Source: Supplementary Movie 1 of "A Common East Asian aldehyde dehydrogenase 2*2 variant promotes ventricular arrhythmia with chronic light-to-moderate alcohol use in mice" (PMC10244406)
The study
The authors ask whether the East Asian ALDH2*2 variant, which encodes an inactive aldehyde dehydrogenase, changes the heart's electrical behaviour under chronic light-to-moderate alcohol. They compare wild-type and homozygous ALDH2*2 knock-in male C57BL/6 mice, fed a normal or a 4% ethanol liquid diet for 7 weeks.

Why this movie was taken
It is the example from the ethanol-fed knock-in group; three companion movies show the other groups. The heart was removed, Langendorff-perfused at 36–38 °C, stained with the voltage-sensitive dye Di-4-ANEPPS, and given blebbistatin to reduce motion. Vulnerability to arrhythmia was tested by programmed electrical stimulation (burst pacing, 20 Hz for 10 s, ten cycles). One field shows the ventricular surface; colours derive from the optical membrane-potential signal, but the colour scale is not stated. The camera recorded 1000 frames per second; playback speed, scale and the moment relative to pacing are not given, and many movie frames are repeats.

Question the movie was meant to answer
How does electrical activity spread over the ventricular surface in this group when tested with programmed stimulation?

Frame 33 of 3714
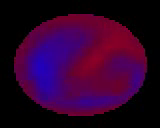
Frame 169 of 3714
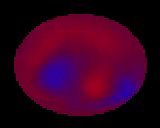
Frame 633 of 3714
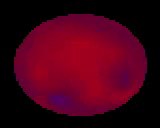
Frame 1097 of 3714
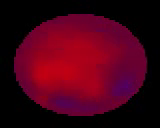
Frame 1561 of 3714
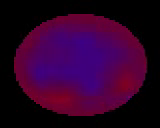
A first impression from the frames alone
A small out-of-phase island exists before the rhythm organises and stays in place afterwards. Seen: at frame 213 a band of cells curls from the upper wall around a small, oppositely shifted island and joins a strip along the lower margin. Almost the same hook returns at frame 319, inside the phase the notes call irregular. An island at about the same place reappears at frames 633, 849, 1097 and 1591, and with its sign reversed at 1379 and 1803. The earlier notes date the stable pockets to the organised phase, but this one seems to come first. Established: waves can pin to a vessel, scar or patch of poor coupling, and an anchored wave can turn irregular activity into stable tachycardia. Inference: this island may be a fixed functional or structural obstacle that seeded the later rhythm. A local motion or dye artefact would also be fixed in place.

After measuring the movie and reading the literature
A heart-edge patch kept the later slower rhythm
In the one heart shown for alcohol-fed ALDH2*2 mice, a fixed patch near the tip beat from the start at about the slower rate that the whole visible surface later adopted, while the middle beat faster around a separate centre; no wave was found circling the patch, and whether the patch caused the later rhythm is untested.

Cause was not tested here, and one test that the strongest reading needs came out against it: the flank's phase map is not conserved through the change of rhythm any better than elsewhere. What follows rests on one heart and one change of rhythm, in 1 of 4 movies.

The patch itself is real. It sits at x 121-126, y 75-85 in frames before and after the rhythm organises, and is among the least like its surroundings in both phases. It is nearly opposite to the main mass but only 29-67 degrees behind its immediate neighbours.

The movie gives about 2.5 images per beat, so I measured rate and phase over many beats. In 7 of 7 overlapping early windows the patch and the bright lower strip run at 0.38-0.395 cycles per image while the main mass and mid field run at 0.445-0.478; from frame 491 all share 0.37-0.382. In the same period phase winds once around a point near (91,57), away from the patch. This core is found in 9 of 10 short early windows, with some displacement, and in none of 7 later ones.

So the first reader was right that the site comes before the regular rhythm, and its rate does too. Anchoring is not supported: no winding surrounds the patch late, at 4 of 4 radii. Early winding there appears in 4 of 16 tests at the fast rate, through weak signal, and in none at the slow rate.

Why the slow rate wins is open. A slow source may have taken over when the rotor ended. But slow pixels also line other margins, the fast rate was already falling, and a margin that follows a fast rotor only intermittently would look similar. I put take-over at about 40% and intermittent block at about 30%. Direction also depends on the beat not being aliased; the authors' traces favour that, the site-3 lag fits poorly, and their initiation arrows at the right flank pull the other way.

Fig. 5f plots a ring at this site, a spot near the early core, and traces turning regular, without comment. Supplementary Figs 5 and 6 show nothing like it in the other groups, and Movie 2 shows no rate split in 7 windows. Slowing and regularisation after loss of a distant rotor are known from scar simulations (PMC6319787). The raw recording, a ratiometric check, flank histology and flank pacing would decide.

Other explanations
1. Fixed obstacle anchoring a wave (first reader). For: fixed place, lag, opposite-sign singularities near its edge early and 4 of 16 windings. Against: 0 of 4 late windings; the steady early core is elsewhere. About 10% for the visible surface; a deeper or unresolved anchor cannot be excluded.
2. Intermittent block: the margins follow the fast rotor only partly (fibrillatory conduction), and the rotor then slows or ends. For: slow/fast ratio about 0.81-0.84, near 5:6; slow rhythm around several margins; fast rate falling beforehand. Against: island and strip stay at 0.38-0.395 while the fast rate drifts. About 30%, nearly as good as take-over.
3. Slow driver at the lower margin or out of view, the island being reached late. A form of the take-over account. For: island lags the strip; a component at 0.194, half of 0.388, at the lower-left margin.
4. Motion, dye or edge artefact. For: bright strip on the curved rim, no ratiometric check described. Against: motion of the dominant mass should carry its faster rate. About 10%.
5. Aliasing. The fast rate lies near the sampling limit. It could reverse direction and the fast/slow order, not the existence of two rates. About 15%. Fig. 5f favours no aliasing: beats about 1.24 times faster early than late by my reading, and site order 1, 2, 3. But the lag to site 3 is about 134 deg there and 84 deg here, and skew did not decide.

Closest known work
Nearest opened: PMC6319787 (passages). Simulations: a distant rotor gives way to wavebreaks near a fibrotic scar, the period lengthens from 222 to 307 ms and polymorphic becomes monomorphic tachycardia. Same: rotor lost, slowing, regularity. Different: simulation, human-sized scar, and the wave ends up anchored there. Left as new: one real mouse-heart example in which the later rate is already present at a margin site before the fast rotor ends, without visible winding at that site.
PMC3213039 (passages): alcohol-fed mice, slow conduction, more tachyarrhythmia, a reentry map; no rate take-over in the passages read.
PMC10244406 (source, opened): plots the ring, arrows and traces without this reading.
PMC8007783, PMC9292734 (abstract openings only): competing drivers in an atrial model; atrial rotor whose loss may not end fibrillation.
From memory, unchecked: frequency domains in ventricular fibrillation.

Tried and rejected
Flank phase pattern specially conserved through the switch: rejected (discs rank 44-50% of 200, pixelwise r 0.1); my first version leaned on the non-specific 0.97 of a check. Island as rotation centre of the organised rhythm: 0 of 4 radii. Island anti-phase to its neighbours: only 12-14% of images. Waveform skew to settle aliasing: controls worked (0.44 in Movie 2, 2.57 in Movie 3), Movie 1 about 0.03, undecided. Phase by global projection: uneven, replaced. Main-island accumulated phase at the slow frequency: removes the fast rotor, so not evidence. Hz values from scripts assumed 2.667 ms per frame and are not used; beat counts and labels give about 19-24 ms per image, and figure labels and scale bars disagree somewhat. A check stopped on an edge error and its unfinished parts were rerun in a check.

